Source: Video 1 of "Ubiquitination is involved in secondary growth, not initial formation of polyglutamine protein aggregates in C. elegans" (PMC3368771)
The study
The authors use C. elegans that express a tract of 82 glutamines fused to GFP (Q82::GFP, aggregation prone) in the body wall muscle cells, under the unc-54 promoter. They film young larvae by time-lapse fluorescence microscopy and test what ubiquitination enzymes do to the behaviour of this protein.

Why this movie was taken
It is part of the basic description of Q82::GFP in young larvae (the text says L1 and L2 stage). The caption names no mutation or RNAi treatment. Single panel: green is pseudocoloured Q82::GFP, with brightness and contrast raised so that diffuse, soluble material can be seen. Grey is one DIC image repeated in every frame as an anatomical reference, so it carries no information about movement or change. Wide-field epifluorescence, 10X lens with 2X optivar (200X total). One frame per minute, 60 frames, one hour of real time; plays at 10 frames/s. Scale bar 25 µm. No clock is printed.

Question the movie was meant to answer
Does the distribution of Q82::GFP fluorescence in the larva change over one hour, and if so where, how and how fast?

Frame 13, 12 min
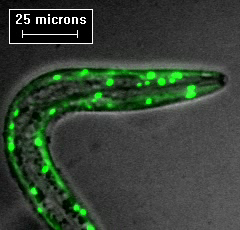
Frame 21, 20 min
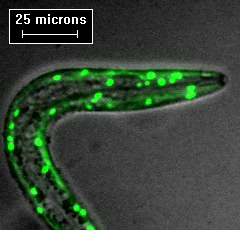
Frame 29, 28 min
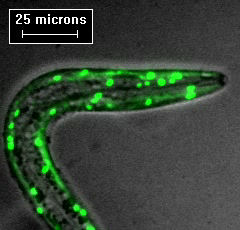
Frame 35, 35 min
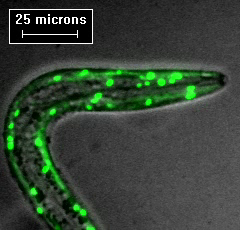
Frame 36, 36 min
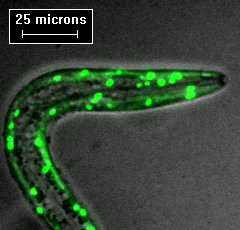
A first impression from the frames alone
Sharp depletion borders persist far longer than free diffusion should allow. Frames: after the new foci form, the strip beside them dims by about 40% or more, while the neighbouring band stays bright and the step remains for tens of minutes. Established knowledge: a freely soluble protein of this size should even out over several micrometres of cytoplasm within seconds to a few minutes. Inference: either the step is a muscle cell border, which would make the depleted length a readout of one cell's extent, or part of the 'diffuse' pool is not freely mobile, for example bound to myofilaments or already in oligomers. Both would change how the diffuse signal is read. Variation in strip thickness can make static steps but not one that appears with a focus.

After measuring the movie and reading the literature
New clumps drain limited stretches of worm muscle
When clumps of a sticky protein form in worm muscle, the dissolved protein beside some of them drains away over a limited stretch, and in one place the next stretch stayed bright for over half an hour, probably because it belongs to another muscle cell.

The decisive tests, a membrane marker and bleaching across the border, do not exist for these movies. What follows on cause is inference.

When aggregates form in these larvae, dissolved Q82::GFP beside some of them drains away. Four of seven new foci in the main movie lie by a drained stretch; three do not. That gives three drained stretches, plus two in Video 2, one beside an aggregate that was already growing.

The first reader claimed sharp, lasting borders. One of five stretches shows that. On the lower outer flank the strip drops to about half while the next patch is unchanged. There was no step before; the ratio is 0.42-0.49 over frames 31-56 and the position is fixed for 35-40 minutes. It survives likely codec refreshes, but lies 4-5 pixels from the image edge. The border past the bend is graded over about 9 µm, broadens with time, and its visible edge is mostly older. The inner wedge and the timed Video 2 stretch also end in gradients; the last is hidden under aggregates.

Is the diffuse pool mobile? Of three stretches timed, the wedge shows no lag with distance (-0.03 +-0.08 min/µm), Video 2 a small lag (0.12 +-0.04) that still amounts to under a minute over 7 µm, and the lower outer strip a reversed order (-0.34 +-0.13) that no diffusion model predicts. So two of three favour quick mixing, and the one with the sharp border does not inform. The neighbour across that border drains by itself in the last five minutes, one event, as a separate cell would.

I favour muscle cell borders at about 75%. Stretch lengths of 15-20 µm and oblique ends suit muscle cells in two rows per quadrant, and overlap of tapered cells would give graded ends. An immobile or oligomeric pool within one cell, about 10%, is not excluded: signal of 27-57% stays behind in strongly drained stretches.

The paper says puncta appear as diffuse material disappears. All seven figures and both movies were examined; none plots where the loss stops. The nearest paper opened, PMC3011017, shows bleaching emptying one cultured cell of huntingtin-GFP while its neighbour is untouched. What is left as new is a small measured example in living muscle, with natural aggregates as the sink. It is expected behaviour. Its practical use, if the borders are cells, is to count nucleation per cell.

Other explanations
Immobile or oligomeric pool making the border inside one cell: about 10%. For: 27-57% of signal remains in strongly drained stretches; the sharp stretch itself shows no diffusion-like order. Against: near-synchronous loss in 2 of 3 stretches, neighbour draining as a unit. The remainder may also be an overlapping muscle row or out-of-focus light. 
Codec, image-edge or display artefact for the sharp border: about 7%. Row 224 is a 16-px block boundary nearby, but the border survives likely refresh frames 25, 37 and 49. It cannot explain drained stretches elsewhere. 
Light or protein from an off-frame focus keeping the edge patch bright: about 5%. For: patch is at the edge. Against: it had the same level before and then dimmed. 
Static strip thickness: explains most of the edge at s~70, not the lower border (ratio about 1 before); about 2% for that. 
Movement, focus, bleaching: about 1%; drift at most 0.3 px, opposite changes side by side.

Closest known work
PMC3011017 (opened by keyword) is nearest: FLIP of Htt exon1-GFP in N2a cells empties nearly all cytoplasm by 150 s, adjacent cells unaffected, inclusions stay; Q23, Q73 and Q145 all mobile, Q145 slower. Same: a mobile polyQ pool bounded by the cell. Differs: bleaching is the sink, cultured cells. 
PMC3368771 (opened): same movies; loss of diffuse signal with puncta, not its extent. 
PMC3793928 (opened by keyword): worm muscle quadrants are two rows in a monolayer with low-conductance gap junctions; no polyQ. That a GFP fusion does not cross them is established knowledge. 
PMC3816611 (opened by keyword): Q40 worms; passages seen do not treat depletion borders. 
PMC10624427: listing only. 
Left as new: measured extent and timing of natural drainage beside forming aggregates in living worm muscle, 5 stretches in 2 movies, with one sharp border. A worm paper on independent nucleation per cell is recalled but was not found; a lead only.

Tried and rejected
Sharp new border at s~70: rejected, graded over about 9 µm. Every new focus drains its surroundings: rejected, 4 of 7. No lag everywhere: rejected, small positive in Video 2, reversed in the lower outer strip. Bleaching, focus, drift and codec refresh rejected as main causes. Video 2's second stretch (patch 103 -> 47 over frames 1-17 while its neighbouring aggregate rises 131 -> 196) was already under way at frame 1, so not timed. Protein balance not attempted: foci saturated. Eight of ten literature searches used.

